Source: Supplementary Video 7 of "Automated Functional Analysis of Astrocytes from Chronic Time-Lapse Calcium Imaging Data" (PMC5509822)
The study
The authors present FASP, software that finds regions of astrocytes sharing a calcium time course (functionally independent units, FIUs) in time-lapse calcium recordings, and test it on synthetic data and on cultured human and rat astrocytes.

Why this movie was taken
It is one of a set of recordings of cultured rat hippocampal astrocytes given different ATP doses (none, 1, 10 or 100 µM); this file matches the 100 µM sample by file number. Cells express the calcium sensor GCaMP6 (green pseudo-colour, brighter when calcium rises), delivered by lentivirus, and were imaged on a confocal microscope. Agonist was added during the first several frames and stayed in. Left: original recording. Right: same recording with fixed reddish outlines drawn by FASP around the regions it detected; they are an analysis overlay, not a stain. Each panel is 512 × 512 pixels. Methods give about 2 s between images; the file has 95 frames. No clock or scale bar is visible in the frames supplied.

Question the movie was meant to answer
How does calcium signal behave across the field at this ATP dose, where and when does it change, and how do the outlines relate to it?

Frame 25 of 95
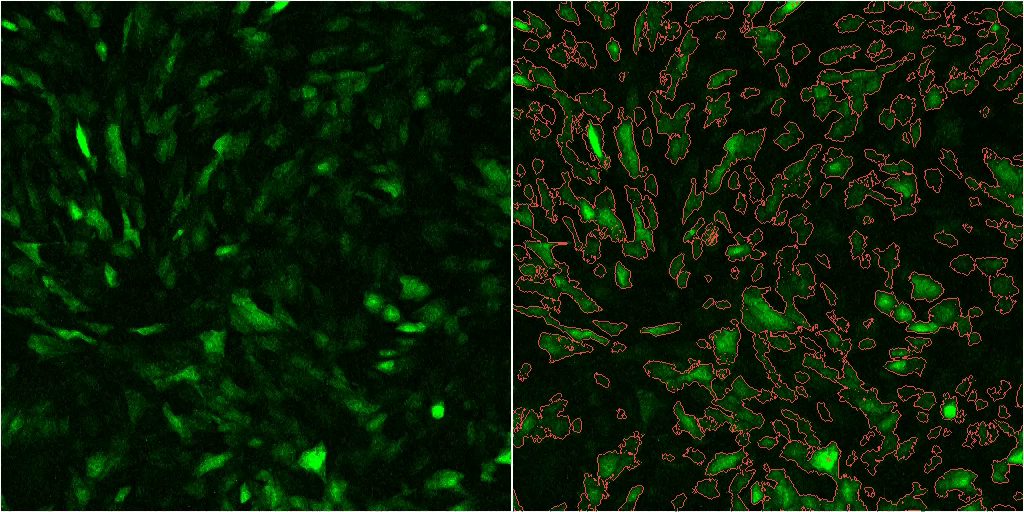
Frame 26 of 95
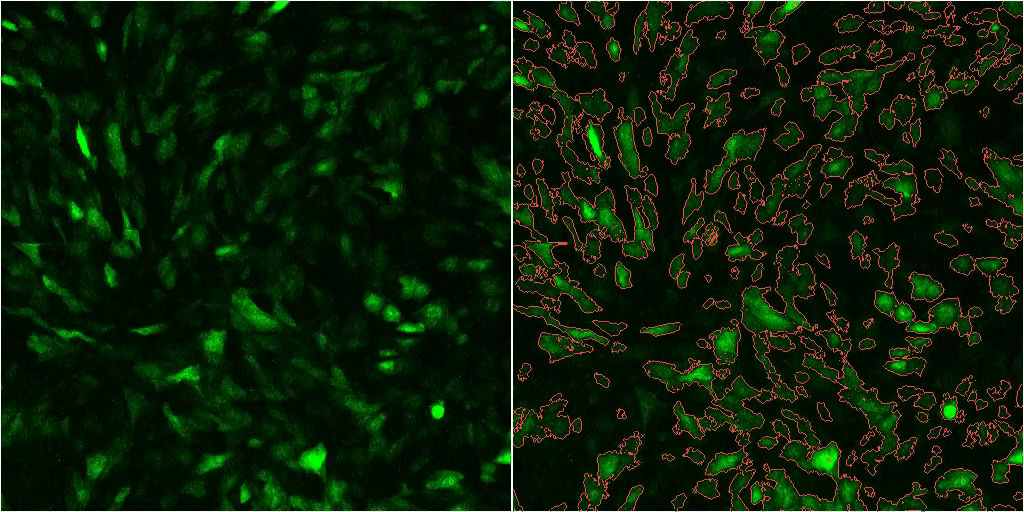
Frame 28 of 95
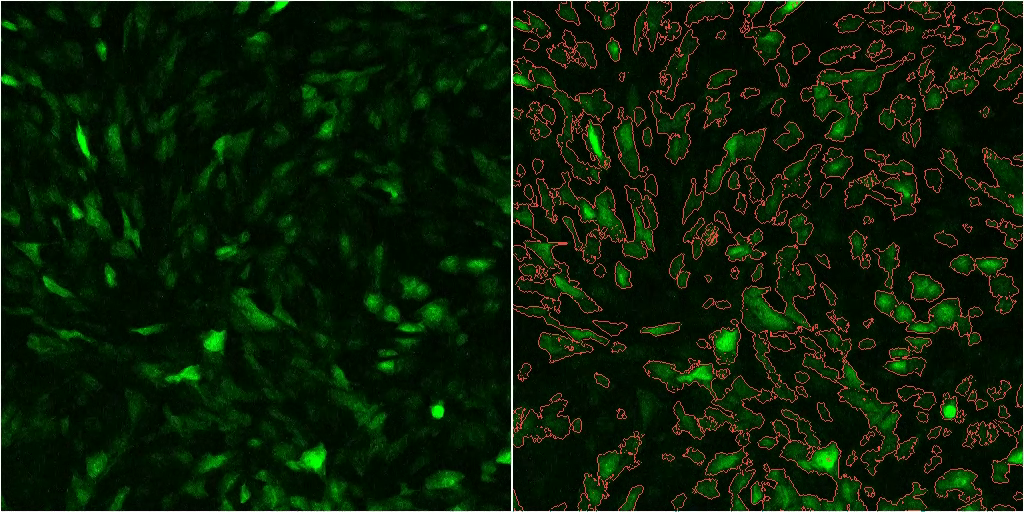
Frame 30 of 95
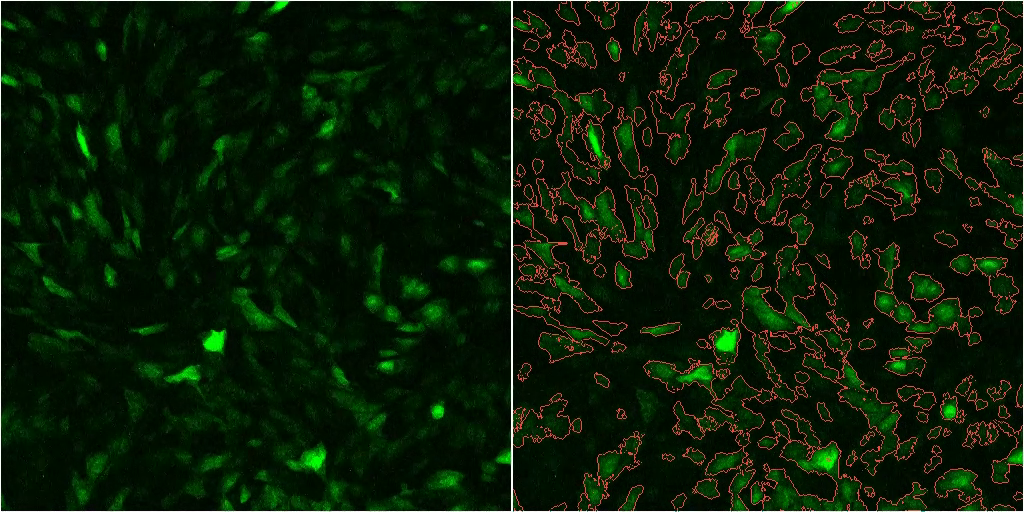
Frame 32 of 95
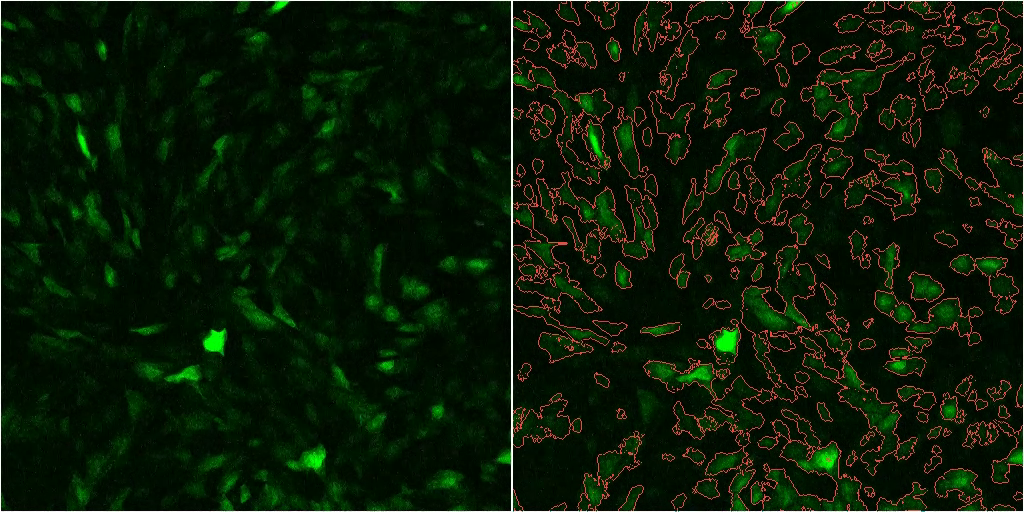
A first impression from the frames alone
One spindle cell turns the shared ATP rise into a pacemaker-like oscillation that slows. Seen: after a flare at frame 25, the cell pulses at frames 30, 34, 38, 42, 46, 50, 54 and 58, nearly dark between pulses. The spacing then lengthens to about 10, 12 and 14 s. Almost all other cells give one transient. Established: IP3-receptor release, inactivation and SERCA reuptake can cycle, and lower IP3 lengthens the intervals. Inference: this cell sits in an IP3 range that allows cycling, and falling ATP or receptor drive slows it. It may instead be another cell type with different purinergic receptors. At about 2 s per frame, a faster rhythm could be aliased to an apparent four-frame period.

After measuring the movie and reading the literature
One ATP-treated cell pulses regularly, then slows
After ATP was added to a dish of rat astrocytes nearly every responding spot brightened once, but one small spindle-shaped cell flashed 14 times, about every 8 seconds at first and about 14 seconds apart at the end.

The tests that would settle cause come first: washout, receptor block, a calcium-insensitive channel, cell-type staining and faster raw imaging. None can be run on these files, so everything about mechanism below is inference.

What is seen is clear. At 100 µM ATP, 249 of 261 responding spots brightened once; only two had four or more peaks. One is the reported spindle cell. It was quiet for 20 frames, joined the shared rise at frame 21, and peaked 14 times from frame 25 to 87. Intervals were mostly four frames until frame 58, then 5, 5, 6, 6 and 7, about 8 s lengthening to 14 s at the stated 2 s per image. Slowing is confined to those last beats.

The video's own coding repeats every four frames, and 9 of 14 peaks fall on one phase of it. That may have shifted some beats by a frame and made the early rhythm look too perfect. It did not create the pulses: no other place has a four-frame rhythm even a quarter as strong, the late beats leave the grid, and the round cell alongside is steady.

No repeater appears among 5 active spots without ATP or 7 at 1 µM, although the same measure recovers every one of 400 pulse trains pasted into each movie. With so few active spots this is weak evidence for ATP dependence. At 10 µM, one of four repeating spots slows steadily; two are irregular, and one pulses before the field response and stops, which speaks against a simple "ATP starts the rhythm" rule.

An ATP-evoked, late-slowing calcium oscillation remains the best account. The authors report ATP-evoked oscillations of decreasing frequency and plot them from another field; for this field they show outlines and amplitudes only. The new part is one long, fast example. Its brisk pulses leave cell type open.

A faint patch 35 pixels away, the other repeater, shares some beats. Correlation favours a link, but a coincidence test does not (p=0.18), several of its peaks match no beat, and the idea that it joins as the rhythm slows failed (p=0.18). It could be part of the same cell. I make no claim of coupling.

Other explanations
Cell type is a separate question, so its odds overlap with the account above.
1. Not an astrocyte (progenitor, neuron, microglia), about 35%. For: small, rare, brisk, thin processes. Against: nothing decisive. Untested: no marker imaged.
2. Rhythm not caused by ATP but starting by chance with it, about 12%. For: a Video 6 cell pulses before the field response. Against: flat for 20 frames and onset at frame 21 with the field. One cell cannot settle it.
3. Aliasing of a faster rhythm, about 7%. For: about 2 s sampling. Against: one-frame rise and two-frame fall are resolved, and intervals change smoothly. Faster imaging is needed to exclude it.
4. Video coding creates the pulses, under 3%; coding shifts some peaks by a frame, likely. Evidence in a check, both ways: 9 of 14 peaks on one phase, but amplitude over four times any other place.
5. Focus or movement, under 3%. Against: adjacent round cell steady. No calcium-insensitive channel.
6. Driven by a neighbour. Against: the only other repeater has 8 peaks against 14.

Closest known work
Nearest: PMC5509822 (source, opened). Same cells and agonist, same class of slowing oscillation. What is left as new: one longer, faster example (14 peaks, about 8 to 14 s) in a field whose traces are not plotted, and a possible but unproven linked patch.
Other opened papers, passages only: PMC4580325, 100 µM ATP gives about 6 peaks in dense HeLa and 3 in dense HEK cells; other cells. PMC6409003, multi-peak ATP responses in corneal endothelium, peak number depends on dose; other cells. PMC13318057, cultured oligodendrocyte precursors and a model with ATP-driven periodic spiking; relevant to the cell-type rival. PMC5601250, human astrocytes differ in P2Y1/P2Y2; no rhythm in the passages read. PMC11985530, astrocyte oscillation models; no such train in the passages read.
Abstracts only: PMC2928752 (modelled pulsating waves through astrocyte gap junctions), PMC3009597 (skipped beats in signalling), PMC5648524 (subgroup of rhythmic astrocytes). Cornell-Bell 1990 not opened.

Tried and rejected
Refractory-follower idea for the neighbour: tested and not supported (p=0.18), withdrawn. Firm phase-locking: mixed tests, not claimed. "The behaviour follows effective ATP doses": narrowed, because control movies hold only 5 and 7 active loci and one 10 µM cell pulses before the response. First locus counter: failed its positive control, replaced. Earlier pixel-wise counts gave many small noisy regions and are not used for the headline count. Video coding, focus and aliasing: considered above; aliasing and one-frame shifts not fully excluded.

